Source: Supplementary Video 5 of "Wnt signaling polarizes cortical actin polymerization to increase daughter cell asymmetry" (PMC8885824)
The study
The authors film neuroblasts of the Q lineage dividing in living, anaesthetised first-stage (L1) C. elegans larvae, and ask how the Q.p cell divides into its two daughters, Q.pa (anterior) and Q.pp (posterior), and what part the actin cytoskeleton and Wnt signalling play.

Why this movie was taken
It is part of the basic description of actin in dividing Q.p cells. It follows QL.p, the Q.p cell on the left side of the animal, which does not migrate, unlike its right-side counterpart QR.p. No mutation or treatment is mentioned. Green is GFP::moesinABD, an actin-binding domain that labels F-actin. Magenta is not explained in the caption; in the matching figures it is mCherry on the plasma membrane and on histone (chromosomes). Neighbouring Q cells can also be in view. Single panel, spinning disk confocal, one frame every 30 s; the printed clock runs from 0.0 to 4.5 min. No scale bar is seen in the first and last frames, and the anterior-posterior direction is not labelled.

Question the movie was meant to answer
Where in the cell is F-actin as QL.p divides, and does its distribution change over time?

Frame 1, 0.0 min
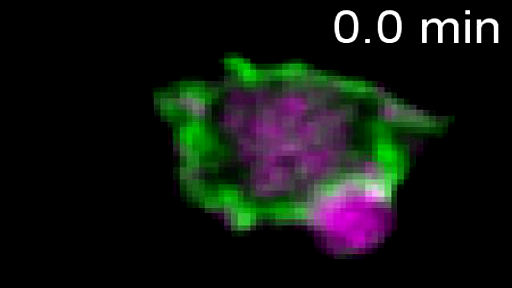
QL.p is a neuroblast that divides unequally. In other work on this lineage, the anterior daughter, Q.pa, is larger and gives rise to neurons, while the posterior daughter, Q.pp, is small and dies by apoptosis. Size asymmetry needs the cleavage furrow to form off-centre. Earlier studies linked this in Q.p mainly to a shifted spindle, whereas the sister, Q.a, relies on asymmetric myosin. Cortical actin could contribute by making one end stiffer, more contractile or more protrusive, and Wnt signalling could tell the cell which end is which. The movie asks whether F-actin, reported by GFP::moesinABD, becomes polarised as QL.p divides.

At this point QL.p has not visibly begun to separate its chromosomes. The histone signal fills a broad, mottled central area rather than a compact plate, which fits late interphase or prophase. F-actin forms a patchy cortical shell around the whole cell, with dense patches at both ends and no clear bias. The cell is still angular, with short actin-rich projections at its corners and a tapered extension at one end, so mitotic rounding is not evident. The compact, intensely mCherry-positive body pressed against it is probably a neighbouring Q-lineage cell or a dying one; one frame cannot decide.

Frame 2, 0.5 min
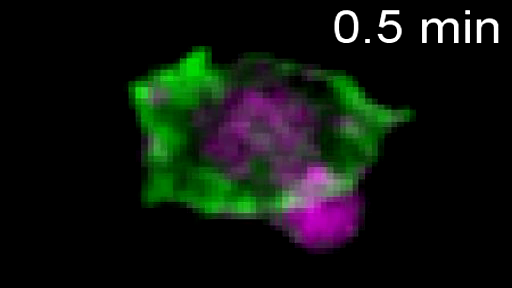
QL.p is remodelling its cortical actin within 30 s, and the balance between its two ends has begun to tilt. At the end away from the tapered extension, F-actin now forms a broader, denser zone with a sharp, actin-rich corner. At the opposite end, the strong patch beside the compact neighbour has faded into a diffuse band, though the base of the extension has become more actin-rich. The cortex over the middle of the cell also looks thinner on one side. Probably filaments are being assembled and dismantled locally, as expected of a cortex that turns over in seconds; a small focal shift could also contribute. One interval cannot show whether this is lasting polarity or fluctuation.

The histone-positive area is somewhat tighter but still mottled, consistent with continuing chromosome condensation, without a plate or separation. The cell remains angular. QL.p and its neighbour shifted together, so this is probably drift rather than migration.

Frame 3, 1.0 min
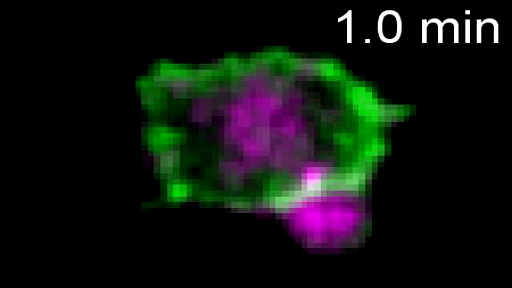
QL.p has reversed the actin imbalance seen 30 s ago, so that tilt was a fluctuation rather than the start of stable polarity. At the end away from the tapered extension, the dense F-actin zone and its sharp corner are gone, leaving a thinner cortex with a few separate patches. Around the base of the extension, F-actin has strengthened into a nearly continuous band, and the thin mid-cell cortex has filled in. Filaments are probably being lost at one end and assembled at the other, though a focal shift could exaggerate the difference; whether this new bias lasts needs later frames.

The histone-positive mass has narrowed along the cell's long axis and brightened, now stretching across the cell. This fits chromosomes condensing and beginning to gather toward a metaphase plate, with faint signal still outside the main mass. No separation or furrow is visible. The cell has lost a corner projection but keeps its extension, so rounding is at most partial.

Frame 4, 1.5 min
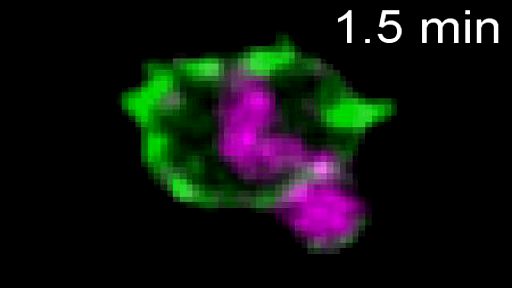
QL.p is condensing and aligning its chromosomes, and its cortical F-actin has gathered into a few dense patches. The histone-positive mass is now brighter and forms a compact bar across the cell's long axis, with a side arm reaching toward the compact neighbour. This fits prometaphase approaching metaphase, the arm probably being chromosomes not yet aligned or a tilted plate; signal from the neighbour's membrane could add to it. The bar lies near mid-cell, so no spindle displacement is evident yet, and no furrow is visible.

The F-actin band around the base of the extension did not last: it has shrunk to a compact focus at the base, leaving thin cortex on either side. A dense patch has appeared at the opposite corner, and another on the flank near the chromosomes. Both ends are again actin-rich, which argues against stable polarity so far. Local disassembly and regrowth, or contractile gathering of filaments, could produce this. The cortex away from the extension is smoother, suggesting partial rounding.

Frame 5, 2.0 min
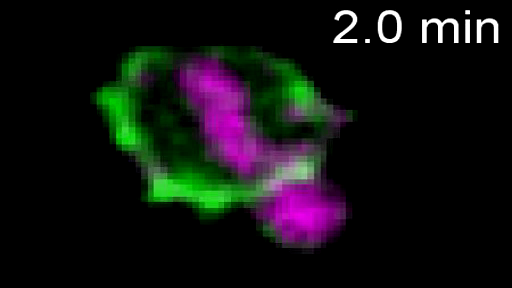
QL.p has now aligned its chromosomes into what looks like a metaphase plate. The side arm seen 30 s ago is gone, and the histone signal forms one straight bar spanning most of the cell's width, which supports the arm having been unaligned chromosomes or a tilted plate. The bar lies about 30° oblique to a right-angled plate but still near mid-cell. If the unlabelled spindle is perpendicular to it, the spindle is probably tilted but not clearly displaced. No furrow or separation is visible.

Cortical F-actin has redistributed again. The dense focus in the extension has gone, leaving mainly membrane signal there and one smaller F-actin patch on the side of its base, and the dense flank patch near the chromosomes has thinned. F-actin has strengthened along the flank leading to the compact neighbour, with a bright patch at that contact that could belong to either cell. The opposite end keeps its F-actin rather than gaining more, so it is mildly favoured mainly because the extension end has lost filaments. Given the earlier reversals, this bias may also be transient.

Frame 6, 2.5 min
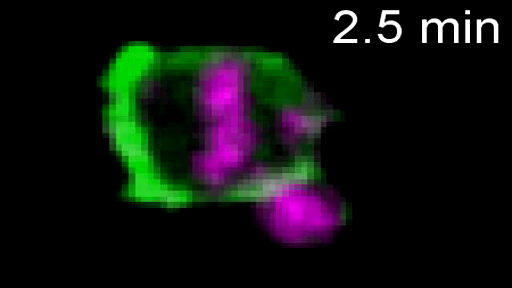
QL.p now has its clearest actin polarity so far: the separate patches at the end away from the extension have joined into a thick F-actin crescent from corner to corner. The same end was already favoured 30 s ago, so the bias has persisted and strengthened. Over the same interval, the adjoining flank toward the neighbour lost its dense patch, and the opposite end kept only thinner cortex. Local polymerisation, cortical flow toward that end, or both could build the crescent; the frames cannot separate them. Probably it stiffens or pushes that end, but whether it marks the future Q.pa or Q.pp awaits the furrow.

The chromosome plate has turned from oblique to nearly perpendicular to the long axis, while the extension and neighbour stayed in place. The spindle has therefore probably rotated into alignment with the actin axis. The plate is uneven and bent at one end but remains near mid-cell, with no clear chromosome separation or furrow, consistent with metaphase.

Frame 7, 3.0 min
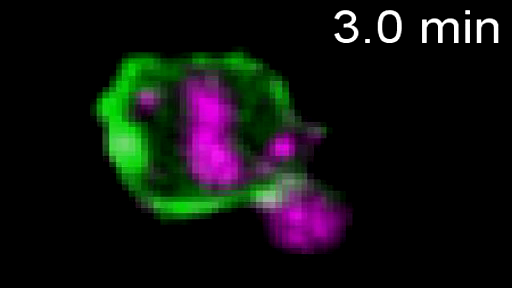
QL.p keeps its actin polarity for a third consecutive frame, but the F-actin crescent is being redistributed. Its two corners have thinned and rounded off, while F-actin has condensed into a thick patch at the middle of that end. F-actin has also strengthened into a continuous band along the flank leading to the neighbour, passing beside one edge of the chromosome plate. The cortex near the extension remains comparatively thin. Loss of the corners suggests delayed mitotic rounding, probably as cortical tension rises, though myosin is not labelled.

The chromosomes still form a single plate, now shorter and more compact and tilted by about 10°, so the spindle is probably rocking rather than locked in alignment. The plate stays near mid-cell, without separation or a furrow; the flank band alone does not establish a contractile ring. The mCherry-positive spot that was already present near the extension has been joined by a clear one at the opposite end, so spots now flank the plate. They are probably internal membranes, perhaps near the spindle poles, but no pole marker confirms this.

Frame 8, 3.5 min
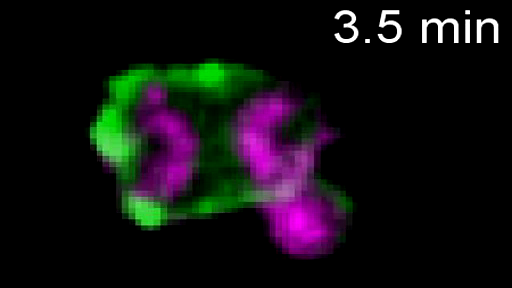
QL.p has entered anaphase: within 30 s its single plate has split into two well-separated chromosome sets. Each set bulges toward the midzone and curves around its own pole, so its edges lie nearest the cell ends. In holocentric species such as *C. elegans*, microtubules attach along the whole chromosome, so arms do not trail behind during separation (PMC7392213); the curve is therefore probably the shape of the whole set drawn around a pole. The former internal spot near the actin-rich end lies beside one arm of its set rather than in the hollow, which weakens the suggestion that it marks a pole.

F-actin polarity has survived chromosome separation, and the contrast between the ends has sharpened because the extension-bearing cortex has lost most of its signal, not because the other end has gained. The end away from the extension keeps dense F-actin, now broken into patches with the corner beside the lower flank refilled. The continuous flank band has thinned. A bright focus on the opposite flank and a weaker one on the neighbour-side flank now lie level with the midzone; they may be the start of a contractile ring, but no furrow has formed. The midzone is still near mid-cell, so clear spindle displacement is not evident.

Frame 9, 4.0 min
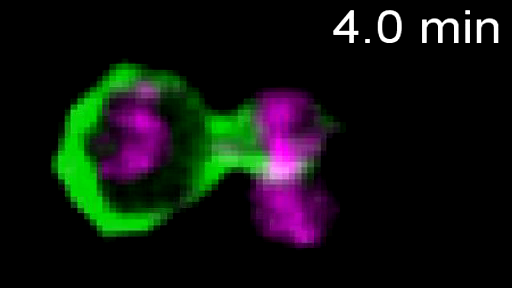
QL.p is dividing unequally: within 30 s a furrow has pinched it into a large, rounded daughter at the actin-rich end and a much smaller one at the extension-bearing end, about a third of its sister's area in this view. Given the known lineage, the large cell is probably the future Q.pa and the small one Q.pp. F-actin lines the narrow neck, which supports the earlier flank foci as the start of the contractile ring. The neck no longer lies midway between the chromosome sets but about two thirds of the way toward the small daughter's set.

The former F-actin patches have merged into a thick, nearly continuous crescent around the large daughter's outer cortex, which has bulged well beyond its previous edge. The chromosome sets have moved about 40% further apart; cell drift leaves unclear how much each set contributed. Because the anaphase midzone lay near mid-cell, much of the inequality has probably arisen during cytokinesis. This expansion argues against simple contraction under the crescent; polymerisation may push the membrane outward, but cytoplasm squeezed from the smaller side could also inflate it.

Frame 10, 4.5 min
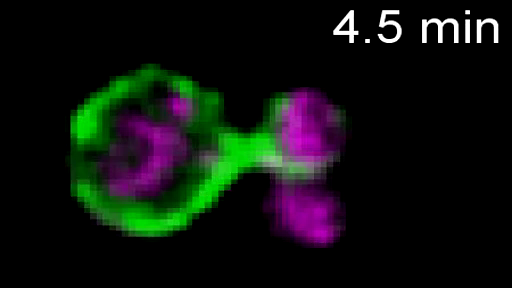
QL.p has nearly finished ingression: the two F-actin-lined sides of the neck have closed into one solid, actin-rich bridge between the daughters. This fits a contractile ring constricted to a narrow remnant around the midzone. The bridge is still continuous, so abscission is not shown.

The large daughter, probably Q.pa, appears to be dismantling its polar crescent. F-actin is weak at the outer pole, between a bright patch on one shoulder and a band along the opposite side, while the cortex elsewhere remains a thinner shell. The image is cut off in a straight line along this pole, so the outermost cortex may be missing; the depth of the gap, and whether the pole is still bulging, cannot be judged. The remaining outline is rounder than 30 s ago. F-actin enrichment was therefore clear from metaphase through furrowing and has probably begun to fade once the size difference was set. That timing fits a role in expansion but does not prove cause.

The large daughter's chromosomes remain curved, with the hollow facing the outer pole. They are slightly dimmer, but so are the sister's chromosomes and the neighbour, and they have not spread, so decondensation is not shown.

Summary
QL.p divides by aligning its chromosomes, building a one-sided F-actin cortex and placing a ring that yields unequal daughters. At 0.0 min F-actin formed patches around an angular cell with uncondensed or condensing chromatin. By 1.0 min F-actin was stronger at the extension-bearing end, but this bias did not last. Chromosomes formed a plate by about 2.0 min, and by 2.5 min F-actin had gathered into a thick crescent at the opposite end as the plate turned across the long axis. Anaphase was evident at 3.5 min, with F-actin still concentrated at that end, almost lost from the extension end, and forming foci on the flanks near the midzone. At 4.0 min a furrow separated a large, actin-rich daughter, probably QL.pa, from a small one, probably QL.pp, about a third of its area in this view. By 4.5 min F-actin filled a narrow bridge, and the large daughter's crescent had probably begun to fade, although its outer pole is cut off by the image edge. Polarised actin probably helps that side expand, perhaps by polymerisation pushing the membrane or by changing cortical mechanics, but cytoplasm squeezed from the small side could also do this. In fly sensory organ precursors, targeting the Arp2/3 regulator WAVE to one pole makes that pole the larger daughter (PMC9928585).

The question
The movie answers the question partly, and clearly for this one cell. F-actin lies mainly at the cortex, and its distribution changes strongly: patchy and shifting at 0.0–1.5 min, mildly biased away from the extension at 2.0 min, forming a clear crescent at 2.5 min, still polarised at 3.0–4.0 min, and probably fading at 4.5 min. The contrast between ends rose from about 1.3-fold at 2.0 min to about 2.5-fold at 2.5–3.0 min and 4-fold at 3.5–4.0 min, the last rise beginning with loss at the extension end. F-actin also appears at the furrow and bridge (4.0–4.5 min). The enriched end becomes the large daughter. Calling that end anterior relies on the known lineage, because the axis is unlabelled. The paper's QR.p movie (Video 4) also shows a crescent at the end that becomes the labelled QR.pa, but there it persists after furrowing. In its ectopic EGL-20 movie (Video 13), QL.p shows no such lasting one-sided crescent and is described as dividing symmetrically. These single cells fit a link between Wnt, polarised actin and size, but this movie alone cannot show that actin causes the size difference or involves Wnt.

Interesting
1. The contractile ring may slide toward the small daughter. The flank foci lay about midway between the chromosome sets at 3.5 min (0.42 of the distance from the large daughter's set), yet by 4.0–4.5 min the neck lay at about 0.64, nearer the small daughter's set; cell drift does not affect this. Asymmetric cortical tension or pressure could drive it, or the large daughter's set could have moved away. Confidence is moderate, as a 30 s gap intervenes; faster volumetric imaging of ring, spindle and membrane, with local ablation of crescent actin, would test it.

2. Actin polarity reverses before it stabilises around metaphase (1.0 versus 2.5 min), as the plate turns. Mitotic signals may lock in polarity, or actin may orient the spindle. Confidence is low for any link; metaphase arrest and acute actin disruption, with spindle poles labelled, could separate these.

3. The compact neighbour stays against the end that becomes the small daughter. It is probably QL.aa, the small dying QL.a daughter: QL.a migrates posteriorly over QL.p (PMC4749177), and the labelled QR.aa in Video 4 is similarly compact and strongly mCherry-positive. If so, it supports that end being posterior; it could also supply a contact cue or be a bystander. Confidence is moderate for identity and low for any cue; lineage tracing, a death marker and laser removal before mitosis would test it.

